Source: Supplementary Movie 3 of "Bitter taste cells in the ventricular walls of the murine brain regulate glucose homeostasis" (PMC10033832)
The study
Tanycytes are specialised glial cells lining the third ventricle at the base of the brain. The authors study those that express the taste-transduction ion channel TRPM5 ("M5 tanycytes"), using reporter mice, calcium imaging, sequencing, and ablation or activation of the cells.

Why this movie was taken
It is part of the basic functional description of these cells. It is a confocal recording of one plane in an acute coronal brain slice (300 µm thick by the movie description; the methods say 200 µm) from a 12-week-old male M5-GCaMP mouse. TRPM5-expressing cells carry the calcium sensor GCaMP3, brighter when calcium rises; the green was added to a grayscale recording. No test substance is described for this movie. Single panel: the large dark space is the third ventricle, with tanycyte cell bodies in its wall and processes extending through the median eminence towards its external zone. The methods give 2 frames per second for calcium imaging; playback is 16x faster. No clock or scale bar is seen in the frames supplied.

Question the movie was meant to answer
Does calcium in these tanycytes change without stimulation, and if so, where in the cells and in what pattern over time?

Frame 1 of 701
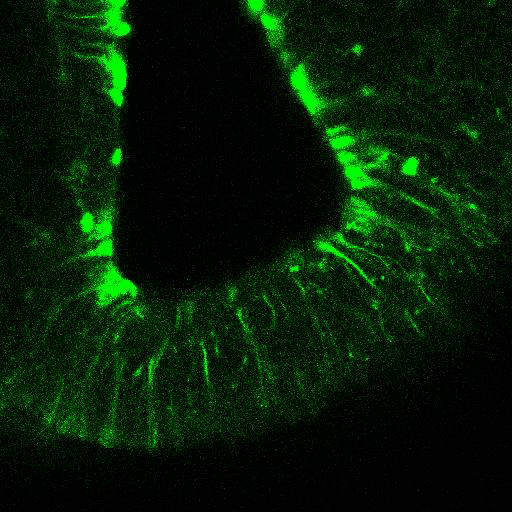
Tanycytes form part of the lining of the third ventricle, and from cell bodies at the cerebrospinal fluid each sends one long basal process into the brain. From the ventricular floor, these processes cross the median eminence to its external zone, where, as known from other work, their endfeet meet fenestrated portal capillaries and neurosecretory terminals. Tanycytes there can transport hormones and regulate peptide release, and tight junctions between floor tanycytes separate the leaky median eminence from the ventricle. TRPM5 is a calcium-activated monovalent cation channel, so a cytosolic calcium rise could open it and depolarise the cell.

GCaMP3 now reveals M5 tanycytes along both walls and in the floor. Somata in the walls and at the corners where they meet the floor are brightest, while many floor cells show mainly thin processes fanning toward the outer surface, some reaching it. Broken stretches probably mark processes leaving the optical plane. One frame cannot separate high calcium from more sensor or a thicker cell volume, so bright somata are not necessarily active, and dim ones may be at rest. With no stimulus described, the recording asks whether individual cells change from this starting level, and whether signals stay local or travel between soma and endfoot.

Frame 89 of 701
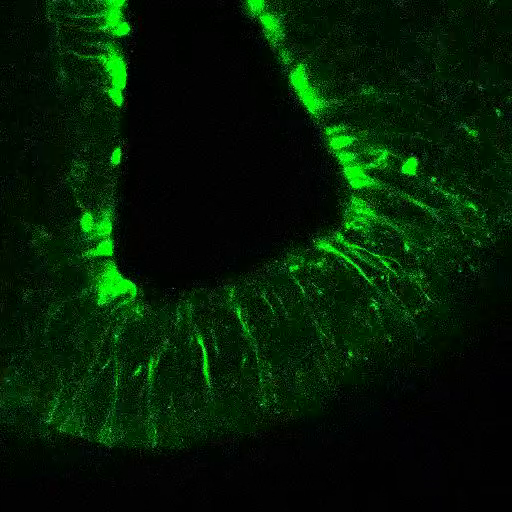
M5 tanycytes are already raising and lowering calcium in their basal processes without a described stimulus, each on its own schedule. A short mid-floor process flashes at least seven times in 44 s (at 2 frames per second), each GCaMP3 pulse lasting a few seconds, and the interval ends near the top of one. At the corner of the ventricle with the brighter fan, a thin forked process has three pulses, beginning at about 10, 25 and 39 s in the fork. Each moves only part of the way toward the ventricle before it fades, while the thicker neighbour stays steadily bright apart from a faint pulse in its outer part.

All these processes brighten and dim in place while the ventricular wall holds position and neighbours stay unchanged, which favours real calcium pulses over tissue movement. Brief, repeated local rises would suit release from internal stores followed by pumping, perhaps with entry from outside; the movie cannot tell which. Most wall somata look steady, though near-saturated signal could hide a rise there.

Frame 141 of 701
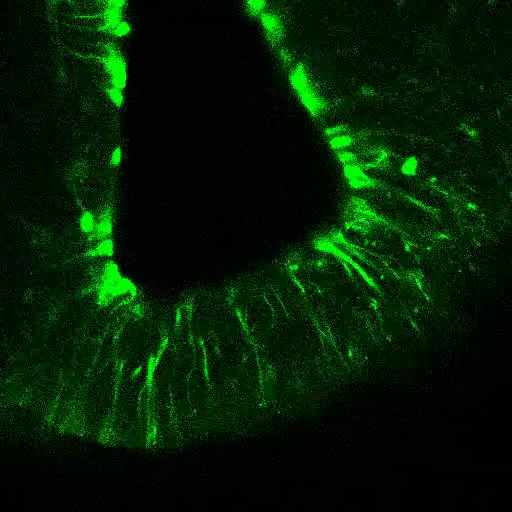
One M5 tanycyte at the corner with the brighter fan is now filled with calcium from both ends. Its apical end gains GCaMP3 signal from about 5 s, and the bright zone spreads down the proximal process by about 16 s. Meanwhile a rise begins in its faint outer part at about 15 s and moves toward the ventricle. The two meet at about 19 s, and the whole visible process is then broad and bright. Two converging fronts suggest separate sites of calcium release, one near the cerebrospinal fluid and one deeper in the median eminence, each relayed along the cell. The endfoot cannot be followed.

The forked neighbour has a separate pulse at about 12 to 17 s, and the short mid-floor process keeps pulsing. Near the opposite corner, a slanted process and a straight one that it crosses both brighten in stages, the straight one reaching the external zone. A floor cell between the mid-floor and the active corner becomes clearest at the end.

Most wall somata remain steady, and no wave crosses between cells.

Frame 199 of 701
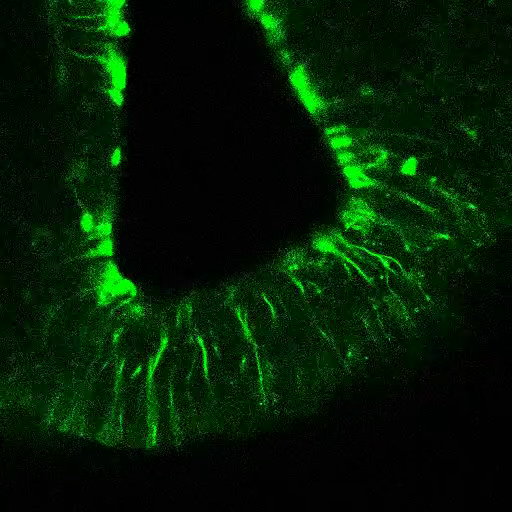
The first large calcium rise of the corner M5 tanycyte ends from its outer part toward the ventricle. The GCaMP3 signal fails first in the outer visible process at about 5 to 8 s and then in the proximal process by about 12 s, while the apical end stays high. A smaller rise enters the outer process at about 8 to 10 s, advances part of the way toward the ventricle and fades, so a wave from the basal side can fail before reaching the apical end. The apical end strengthens again in the last few seconds.

The forked neighbour pulses three times, about 13 s apart. Each pulse starts in the fork and reaches the proximal process 1 to 3 s later, a clear basal-to-apical calcium wave. Its disappearances and returns are therefore its own rhythm, which does not follow the corner cell's.

Nearer mid-floor, a short process stays faint for about 20 s, brightens along its visible length within a few seconds and remains bright. The floor process between these two fades and then begins to brighten proximally. Most wall somata remain steady.

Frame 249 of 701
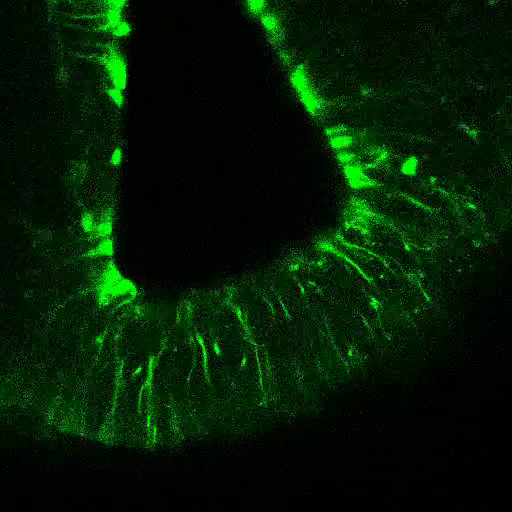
The corner M5 tanycyte raises calcium again from both ends, then lets it fall along the whole visible cell. Its apical end is already strong when the outer process brightens. The GCaMP3 front advances from outside to mid-process by about 3.5 s, the apical front moves outward to meet it, and they join at about 5 s. The process stays broad from roughly 6 to 16 s. A brief further rise then enters from the outer end, and by 20 to 23 s both process and apical end are dim, as expected if pumps clear calcium everywhere.

The floor cell next toward mid-floor carries a wave the other way: its bright stretch lengthens from near the ventricle, and signal reaches the outer process by about 11 s before fading. Together these cells show that calcium can travel in either direction along a tanycyte process.

The mid-floor process that had switched on dims within about 4 to 6 s and does not recover. The forked neighbour sends three pulses toward the ventricle meanwhile, so the cells remain unsynchronised. Most wall somata are steady.

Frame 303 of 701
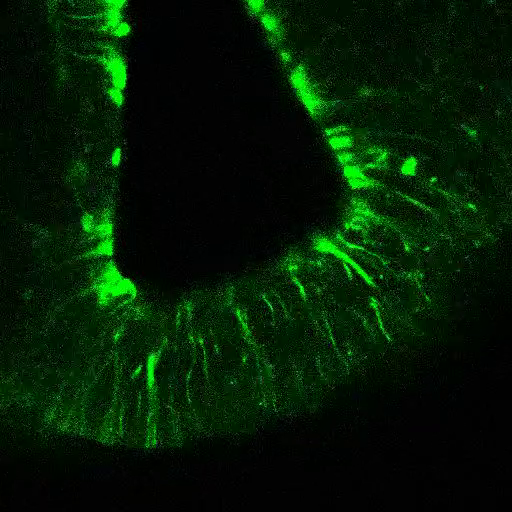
The corner M5 tanycyte first sends a failed calcium wave and then a full one. At about 4 s GCaMP3 signal rises in its outer process, advances to roughly mid-process by 6 s and fades by 10 s without reaching the ventricle. About 15 s after that onset, a second wave enters from the outer end at 19 s and reaches the proximal process at about 25 s, where it joins an apical end that has brightened since about 19 s. The third full rise thus follows the second by about 45 s, while the basal side is triggered more often. Whether a wave invades the whole cell may depend on how far stores have refilled.

The neighbouring floor cell brightens in its outer process at about 9 s and near its proximal end at about 16 s, and the two bright zones join by 18 s. Near the opposite corner, the slanted process stays bright until about 20 s, while a separate wave climbs the straight one from the external zone toward the ventricle between 17 and 24 s. Most wall somata remain steady.

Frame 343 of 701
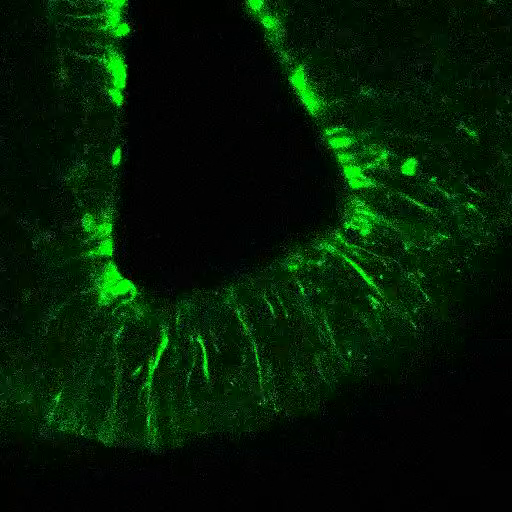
The corner M5 tanycyte ends its third calcium rise from its outer part toward the ventricle. GCaMP3 signal goes from the outer process by about 4 s, from the middle by 7 to 9 s and from the apical end by about 12 s, so recovery follows the same basal-to-apical order as the rise. A new wave enters the outer process at about 14 s, reaches mid-process by 17 s and stalls. The cell therefore finishes with a bright process and a dim apical end, two states that belong to different events.

The forked neighbour carries one wave from its fork to its apical end between about 8 and 11 s. A mid-floor cell carries another from the external zone at about 15 s to mid-process by 20 s. The short mid-floor process pulses twice, about 13 s apart, as part of its own rhythm.

Near the opposite corner, the slanted process brightens along its visible length within about 3 s and stays bright. The straight process it overlaps pulses only near the external zone, so the two are probably different cells. Most wall somata remain largely steady.

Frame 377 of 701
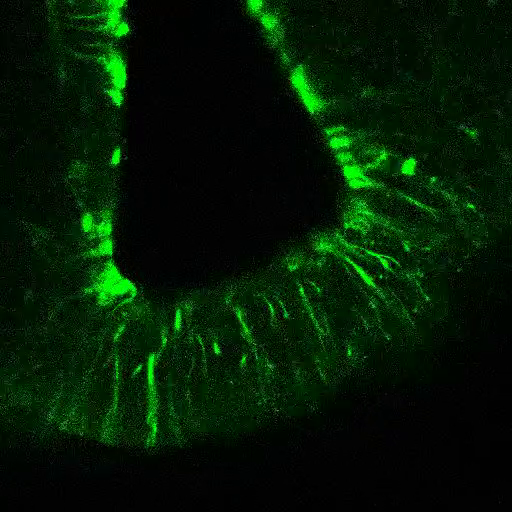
The corner M5 tanycyte starts its fourth large calcium rise at the basal side. The earlier half-way wave fades by about 3 s, and the process stays thin until about 13 s. GCaMP3 signal then appears in the faint outer part and reaches mid-process by about 16 s, while the apical end is only beginning to brighten. This outer onset comes about 19 s after the stalled wave and 42 s after the last full one, so roughly every second basal event invades the whole cell here.

The neighbouring floor cell is doing the same: its outer process brightens at about 12 s and the proximal part by 16 s. The forked process sends pulses toward the ventricle at about 4 and 15 s.

Near the opposite corner, brightness is handed over between two overlapping processes. The slanted one loses its signal by about 11 s. In the straight one, signal spreads outward slowly from its ventricular end and the whole outer half brightens at about 13 s, reaching the external zone. Most wall somata remain steady.

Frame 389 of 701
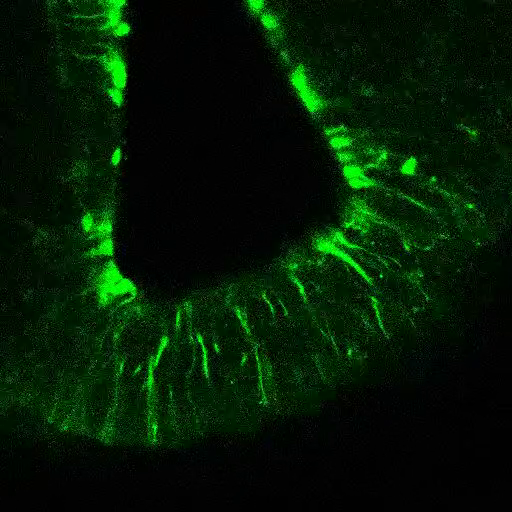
The corner M5 tanycyte's fourth calcium wave reaches the ventricle. The GCaMP3 front moves up the basal process to its proximal part by about 4.5 s, while the apical end brightens from about 2 s, and the two join by 5 s. From first outer signal to full cell this takes about 8 s. The bright stretch deeper in the tissue switches on separately at about 4 s, after the wave has passed, so it is probably another process.

Two neighbours carry waves in the same direction. In the forked cell, signal leaves the fork and reaches the ventricular end by about 3 s, which is why its outer branch dims. In the floor cell next toward mid-floor, the bright zone moves to the ventricular end by 3 to 4 s as its outer process fades. Basal-to-apical travel would let events near the endfeet be reported to the ventricular side, though the movie does not show what triggers them.

A mid-floor outer process and a shorter one nearer the opposite corner brighten within about 2 s of each other, and the slanted process there switches on. Most wall somata remain steady.

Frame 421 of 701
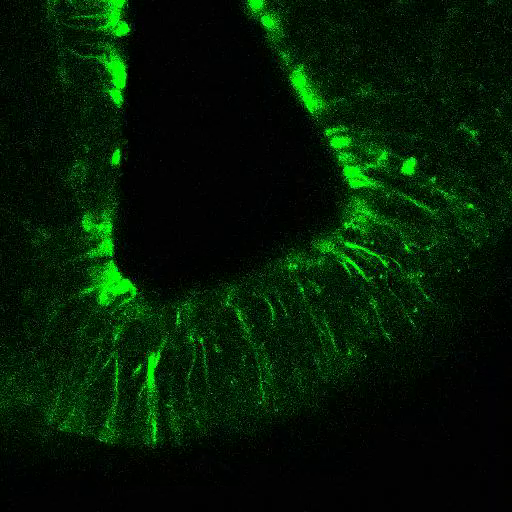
The corner M5 tanycyte's fourth calcium rise is prolonged by a further wave before it ends. GCaMP3 signal in the outer process weakens at about 3 to 7 s while the apical end is still strong. A new wave then enters at the outer end at 7 s and runs into the still-bright proximal process by about 10 s. The apical end dims from about 10 s and the outer process follows, leaving only a weak proximal stretch by 16 s. Waves arriving before the last has cleared would keep calcium high for longer.

The forked neighbour sends pulses toward the ventricle at about 1 and 13 s, on its own rhythm of roughly 13 s.

Near the opposite corner, the slanted process dims while the straight one carries a clear basal-to-apical wave. Its outer process brightens at the external zone at about 6.5 s, the middle by 8.5 s and the ventricular end by about 12 s, and then stays bright. A mid-floor outer process brightens and fades again within a few seconds, a short pulse of its own. Most wall somata remain largely steady.

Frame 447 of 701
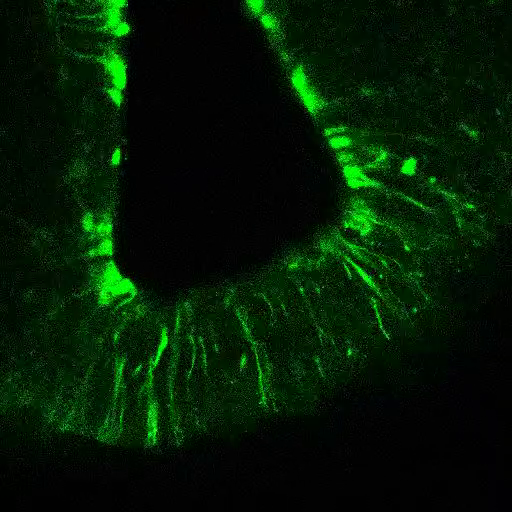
The corner M5 tanycyte is starting a fifth calcium wave from the basal side. Its process is dim by about 2 s. GCaMP3 signal then rises in its faint outer part at about 11 s and fills the visible process to about mid-length by 13 s, while the apical end stays moderate. The outer onset comes about 20 s after the previous one. A deeper bright stretch switches on earlier, at about 7 s, but its timing is independent of this cell, so it is probably a different process.

A mid-floor cell shows the same direction clearly: signal strengthens in its outer process at 1 to 2 s, passes the middle at about 4 s and brightens the proximal part by 5 s, then leaves the outer process before a new outer pulse begins at about 9 s. The shift from outer to proximal and back is therefore two successive waves, the second just beginning.

The forked neighbour pulses at about 8 s, also from fork to ventricle. Near the opposite corner, the slanted process switches on within 2 s; the straight one dims as a new short pulse starts at its external end. Most wall somata remain steady.

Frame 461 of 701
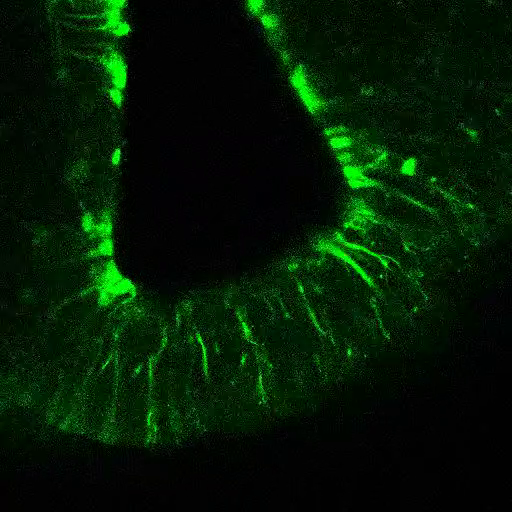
The corner M5 tanycyte carries its fifth calcium wave up to the ventricular end. Its proximal basal process strengthens by about 2 s, and the apical end gains GCaMP3 signal by about 6 s to form one broad, bright stretch. Counting from the first outer signal, the wave has taken about 8 to 9 s to cross the visible cell from basal to apical side, which suits a slow relay of calcium release along the process.

The forked neighbour brightens over the last 3 to 4 s because its own pulse travels from fork to ventricle. The neighbouring floor cell toward mid-floor starts a wave at its outer end at about 4 s and fills to mid-process by 7 s. In both, as in the corner cell, signal begins on the side of the external zone.

Near the opposite corner, calcium falls in both overlapping processes: the slanted one and the outer part of the straight one dim between about 2 and 5 s. The mid-floor cell's outer pulse ends and a new one begins at about 6.5 s, close to the pace of its earlier pulses. Most wall somata remain steady.

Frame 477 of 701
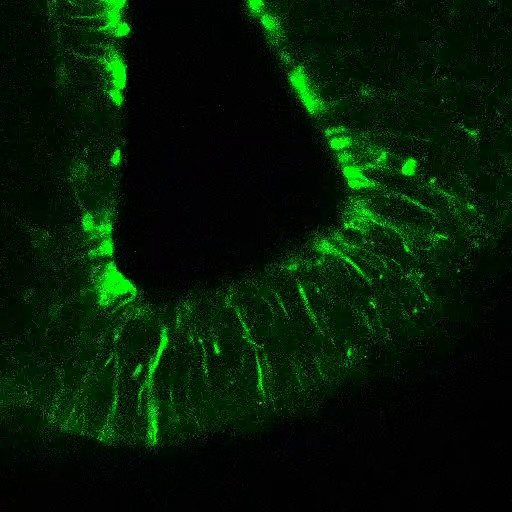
Near the opposite corner, two overlapping M5 tanycyte processes raise calcium one after the other, so their brightening is not a single outward wave. The slanted process lights along its proximal length by about 5 s, and a side branch where it meets the straight process is bright at the same time. At about 6.5 s the straight process then brightens at the external zone, and its GCaMP3 front moves toward the ventricle, reaching the middle by 8 s. The straight process therefore carries a basal-to-apical wave beneath a separately active neighbour.

The corner tanycyte is ending its fifth rise from the outer side: its process is thin by about 5 to 7 s, while the apical end dims less. The forked neighbour fades too as its short pulse ends.

The floor cell next toward mid-floor takes over, its wave passing from the middle to the proximal part at about 1.5 s and then leaving most of the visible process bright. A mid-floor cell starts another outer pulse near the end. With one cell falling as others rise, activity remains mostly unsynchronised, and most wall somata remain steady.

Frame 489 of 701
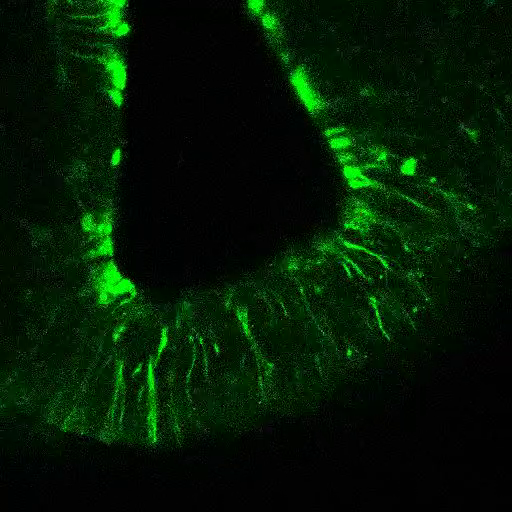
The straight M5 tanycyte process near the opposite corner carries its calcium wave almost to its ventricular end. GCaMP3 signal that had started at the external zone brightens the inner third within about 1 s and is nearing the top of the visible process at 6 s, while its outer part stays bright. The slanted process over it is bright too. The wave thus takes about 8 s to travel most of the visible process from basal to apical side.

The corner tanycyte completes its fifth calcium fall: its apical end fades over about 4 s and the process is thin. At the very end a new rise is just starting in its faint outer part. The two thin processes beside it brighten independently, the forked one through a pulse that passes from fork to proximal part at about 3 to 5 s. The deeper stretch also switches on while the corner cell is dim, which again marks it as a separate process.

The floor cell toward mid-floor dims. In the mid-floor cell, signal leaves the outer process and then strengthens proximally, as a wave toward the ventricle would. Most wall somata remain largely steady.

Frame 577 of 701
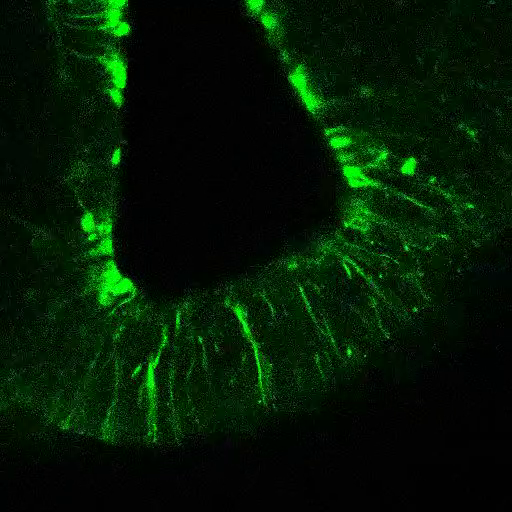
The corner M5 tanycyte makes a brief sixth calcium wave, then only failed ones. The GCaMP3 front climbs from the outer to the proximal process within about 4 s and stays bright to about 12 s, but the apical end gains little. Three weaker pulses follow in the outer process at about 16, 30 and 43 s, and each dies before the proximal half. The basal side is still active, but its waves no longer invade the cell, perhaps because stores or excitability have run down.

The floor cell next to it brightens from near the ventricle outward over about 1 to 8 s, an apical-to-basal wave that again shows both directions are possible. A mid-floor cell repeats outer pulses about every 10 s; the last, at about 42 s, fills its whole visible process within about 2 s and is by far the strongest, too fast to give a direction.

The straight opposite-corner process dims over the middle of the interval and then carries a new basal-to-apical wave from about 36 s to 44 s, while the slanted one loses signal near the end. An oval soma just beside that wall brightens late, while the wall somata next to it stay steady.

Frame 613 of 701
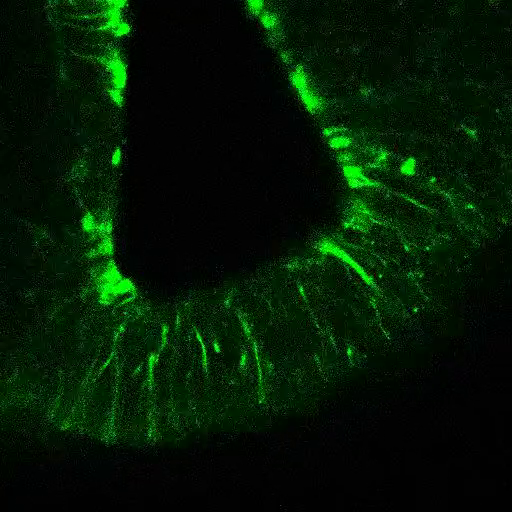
The corner M5 tanycyte raises calcium a seventh time, now from within its proximal process. GCaMP3 signal strengthens there at about 8 s. One edge spreads outward, reaching the outer visible process by 12 s and its faint continuation by 14 s, while the other reaches the apical end at about 13 s. A single starting site sending calcium both ways is the clearest sign here that waves are bidirectional in one cell. The rise comes about 48 s after the sixth reached this part of the process, with three failed outer pulses between.

The mid-floor cell carries two waves the other way. The first starts near the external zone at about 6 s, fills the process by 8 s and leaves only a bright proximal stretch by 12 s; the second starts at the outer end at about 14.5 s. What looked like an exchange of bright stretches is one wave ending and the next beginning.

The straight opposite-corner process loses signal from the outer part toward the ventricle, as expected when a wave clears behind its front. The oval soma beside that wall stays bright, and the other wall somata are steady.

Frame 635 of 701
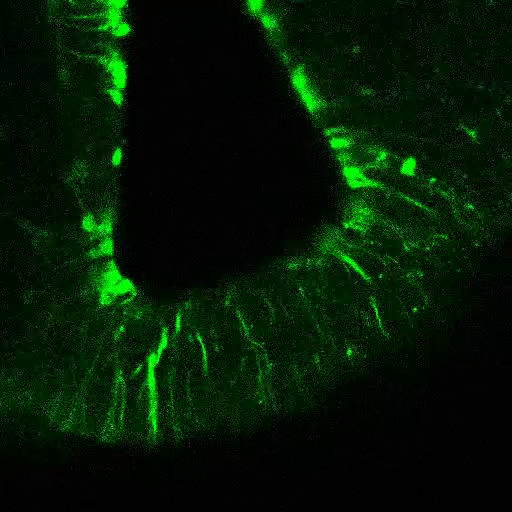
Near the opposite corner, two overlapping M5 tanycyte processes raise calcium in turn as the corner cell ends its seventh rise. The slanted process brightens by about 1 to 2 s. Separately, the straight process lights near the external zone at about 3.5 s, and its GCaMP3 front travels toward the ventricle, passing the middle by 5 s and reaching the top by about 7.5 s. The apparent rise at both ends therefore comes from two processes, each with its own onset, rather than two release sites in one cell. The straight process last began such a wave about 30 s earlier.

The corner cell's calcium falls toward the middle of its process. The apical end dims first, from about 4 s, the outer end follows, and a short mid-process stretch is last to remain bright. The deeper stretch brightens meanwhile on its own schedule, and the forked neighbour sends one pulse toward the ventricle at about 2 to 4 s.

The mid-floor cell's proximal signal fades and a new pulse begins in its outer process at about 6.5 s. The oval soma beside the opposite-corner wall has dimmed sharply, while most wall somata remain steady.

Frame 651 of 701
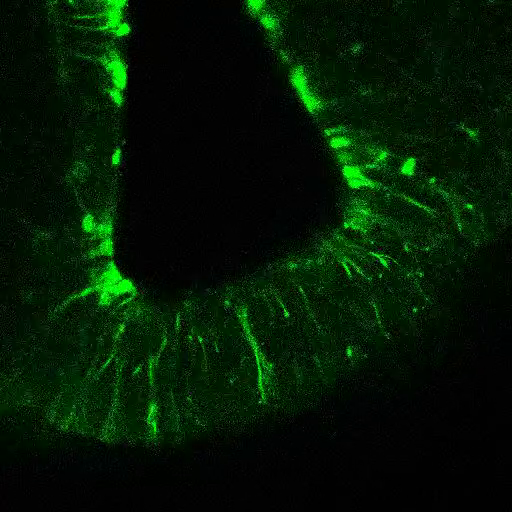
A floor M5 tanycyte between mid-floor and the opposite corner sends a calcium wave from apical to basal side. Its GCaMP3 signal strengthens near the ventricle by 4 s, reaches the middle of the process at about 5.5 s and the outer process by 6.5 to 7 s, then stays bright. The bright edge advances along a fixed line while the cells around it change independently, so calcium release relayed along the cell fits better than a process entering the plane. This cell's earlier waves mostly ran the other way, so one tanycyte can probably conduct in both directions, although strands overlap here.

The straight opposite-corner process ends its rise within seconds, and a new pulse appears near its external end at about 7 s, which is why signal seems to last longest there. The slanted process switches off at about 3 s. The corner cell's seventh rise fades out, its mid-process last, as the thin branch beside it brightens, and the forked process pulses again at about 7 s. A lateral process beneath the opposite-corner somata lights by 6.5 s, while most wall somata stay steady.

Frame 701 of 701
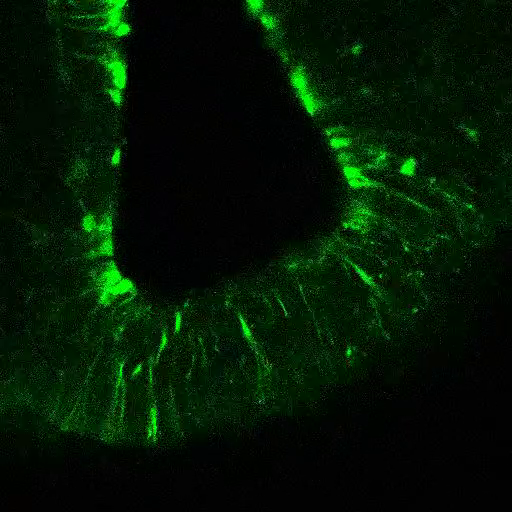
The corner M5 tanycyte makes an eighth large calcium rise, about 35 s after the seventh. GCaMP3 signal begins in its outer part at about 3 s, reaches the proximal process at 6.5 s and the apical end at about 8 s, then fades by about 16 s. A new outer wave is beginning at 23 to 25 s. Its thin neighbours pulse at times unrelated to it, so rocking of the tissue would not explain the cycle.

The mid-floor floor cell clears calcium from its outer process first, keeps a proximal remnant, and then lights along its length again at about 8 s. The straight opposite-corner process sends two brief pulses from its external end toward the ventricle, while the slanted one over it switches on at about 13 s and stays on, so the proximal part left bright belongs to a second process.

Overall, unstimulated M5 tanycytes generate repeated calcium waves along their basal processes, most often from the outer side toward the ventricle but also outward or from both ends. Cells are mostly out of step, no wave is seen passing between them, and most wall somata stay steady near saturation.

